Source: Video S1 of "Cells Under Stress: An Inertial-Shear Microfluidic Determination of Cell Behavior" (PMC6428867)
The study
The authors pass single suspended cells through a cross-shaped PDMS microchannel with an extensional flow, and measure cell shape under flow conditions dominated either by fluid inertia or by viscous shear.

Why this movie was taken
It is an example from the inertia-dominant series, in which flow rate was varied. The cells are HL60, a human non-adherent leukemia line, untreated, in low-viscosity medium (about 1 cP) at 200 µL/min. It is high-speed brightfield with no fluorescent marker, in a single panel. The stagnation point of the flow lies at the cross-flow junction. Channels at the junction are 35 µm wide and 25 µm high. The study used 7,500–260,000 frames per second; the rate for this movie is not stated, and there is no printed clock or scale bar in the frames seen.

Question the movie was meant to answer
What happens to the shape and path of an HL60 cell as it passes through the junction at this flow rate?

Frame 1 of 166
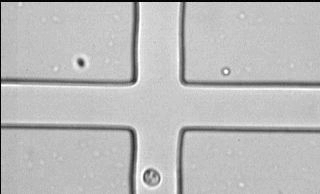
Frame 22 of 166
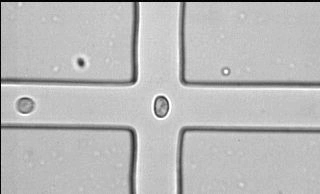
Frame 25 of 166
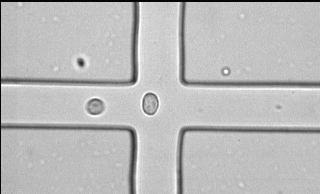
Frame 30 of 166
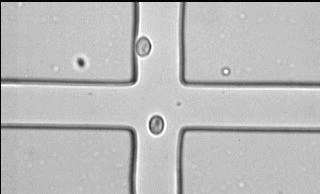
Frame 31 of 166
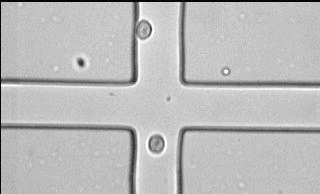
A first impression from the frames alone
The held cell's optical contrast changes as it reverses, suggesting it moves in depth. At frames 19-22 the held cell has a dark rim and strong halo. By frames 24-25, while it drifts back toward its inlet, its interior is paler and the rim thinner, and at frame 29 it is paler still. It moves only a few µm per frame at frames 24-25, so motion blur is a poor explanation there. The later midline cell also goes from dark-rimmed (frame 151) to pale (frame 156) as it reverses. Cells that crossed to the far wall (frames 114, 128) are pale too. In brightfield this kind of change usually means a focus shift, so the reversal probably includes motion in depth, as a spiral about the outlet axis would require. Focus could then serve as a depth gauge already present in the movie. Cell thinning as it stretches is an alternative.

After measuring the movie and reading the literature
Cells change focus where fast flows collide
In a fast cross-shaped channel, all 7 cells entering from the left gained a brighter outline halo at the junction while 3 of 4 entering from the right did not, which fits cells being carried to different depths, although depth itself was never measured.

Cells in a cross junction are usually drawn as stretched in one plane. The first reader saw a held HL60 cell lose contrast as it drifted back toward its inlet and proposed motion in depth.

What is missing comes first. Depth was not measured: nothing in the movie lies at a known depth, so neither a focus calibration nor an arc in depth can be tested. Only 2 of 7 left-entry cells reverse in the junction, and the second is partly blurred when it looks pale.

The central observation holds for the first cell. Over frames 22-26 it moves 3-4 pixels per frame and keeps nearly the same outline, while its side rim weakens from -112 to -83. At equal crosswise position its top and bottom rim is darker inbound than outbound. Blur and lighting cannot easily do this. The claim that it is paler still at frame 29 is wrong: it has darkened again. Cells at the far wall are not simply pale.

A spiral about the outlet axis should treat cells from opposite inlets oppositely. The side halo rises in 7 of 7 left-entry cells and stays flat in 3 of 4 right-entry cells. At matched position, speed and elongation, one pair differs almost twofold. But with every cell counted the halo difference gives p 0.073 and the side rim p 0.11; only the top-bottom rim, which blur affects, is clear at p 0.006. Left cells are also more stretched (p 0.012), so stretching remains a rival, though a left cell at 1.14 is dark and a right cell reaching 1.20 is pale.

In the 33 cP movies the halo stays within 6 grey levels of inlet in 12 of 12 tracks. Rim and core are less steady: the rim varies by 17-26 in 3 of 12 and core by up to 44. At 400 uL/min three left-entry cells go from dark to pale at a reversal; one left and one right cell do not fit. At 600 uL/min stretch confounds the same step.

Some depth motion is the best explanation (about 75%); an inertial spiral as its cause is inferred (about 60%). The source paper, including Figures 1-5 and both supplements' text, does not mention it. Spiralling rigid particles in a near-identical junction have been simulated, and brightfield defocus is an established depth gauge. What is left as new is an uncalibrated, entry-side-dependent focus change in 11 cells of one movie.

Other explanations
1. Stretch or thinning (about 12%). For: left cells are more stretched (max H/W 1.14-1.53 v 1.00-1.20, p 0.012), and rim and core do change in some 33 cP cells. Against: fading over frames 22-26 with little outline change; left H/W 1.14 dark v right 1.20 pale; halo flat in 12 of 12 tracks at 33 cP, with H/W up to 1.46. Thickness along the view axis is unseen.
2. Motion blur (about 5% as main cause). For: fast inlet cells have weak side rims, fast outlet cells weak top-bottom rims; it contributes to the midline cell at frame 156 and to the top-bottom rim comparison. Against: equal low speed at frames 22-26; matched-speed pair.
3. Cell spin or internal texture (about 5%). For: internal pattern changes. Against: rim and halo change all round.
4. Lighting or wall lensing by position (about 2%). Against: left and right cells differ at one place. Wall overlap does contaminate rims near x 144.
5. Cell-to-cell difference (about 1%). Against: inlet halo is similar in 6 left (20-25) and 3 right cells (25-28); the two others start at 32 and 42.

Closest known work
Nearest: PMC10372015 (opened). Simulated rigid sphere in a cross-slot, height/width 0.6, Re 120, steady vortex; particles close to the mid-plane revolve about the outlet axis and oscillate in top view. It says Gossett 2012 videos of beads, droplets and cells, and glass beads at Re 80, oscillate similarly, and that deformable particles remain to be studied. Same: near-equal geometry (here 25/35 = 0.71), overshooting path. Differs: rigid, simulated, no optical signal. Left as new: only an uncalibrated, entry-side-dependent contrast change in living cells (7 of 7 left, 3 of 4 right).
PMC9246883 (opened): calibrated brightfield defocus as a depth gauge for beads in microflows. Same: focus as depth. Differs: reference library, beads, other flows.
PMC6428867 (opened): source, does not report it.
PMC8471242, PMC7281218: seen in search only. Haward 2016: seen only as a citation.

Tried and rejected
Whole-cell contrast mixes blur and focus; replaced by side and top-bottom sectors. The 5 v 3 comparison (p 0.036) was chosen by outlet direction and is superseded by all 7 v 4 cells. 'All right-entry cells fade' rejected: 3 of 4. 'Contrast is flat at 33 cP' narrowed to the halo: rim and core vary in some tracks. My earlier '11 tracks' was a miscount: 12. A simple left-dark, right-pale rule is not clean at 400 and 600 uL/min. Depth calibration from the movie is not possible.

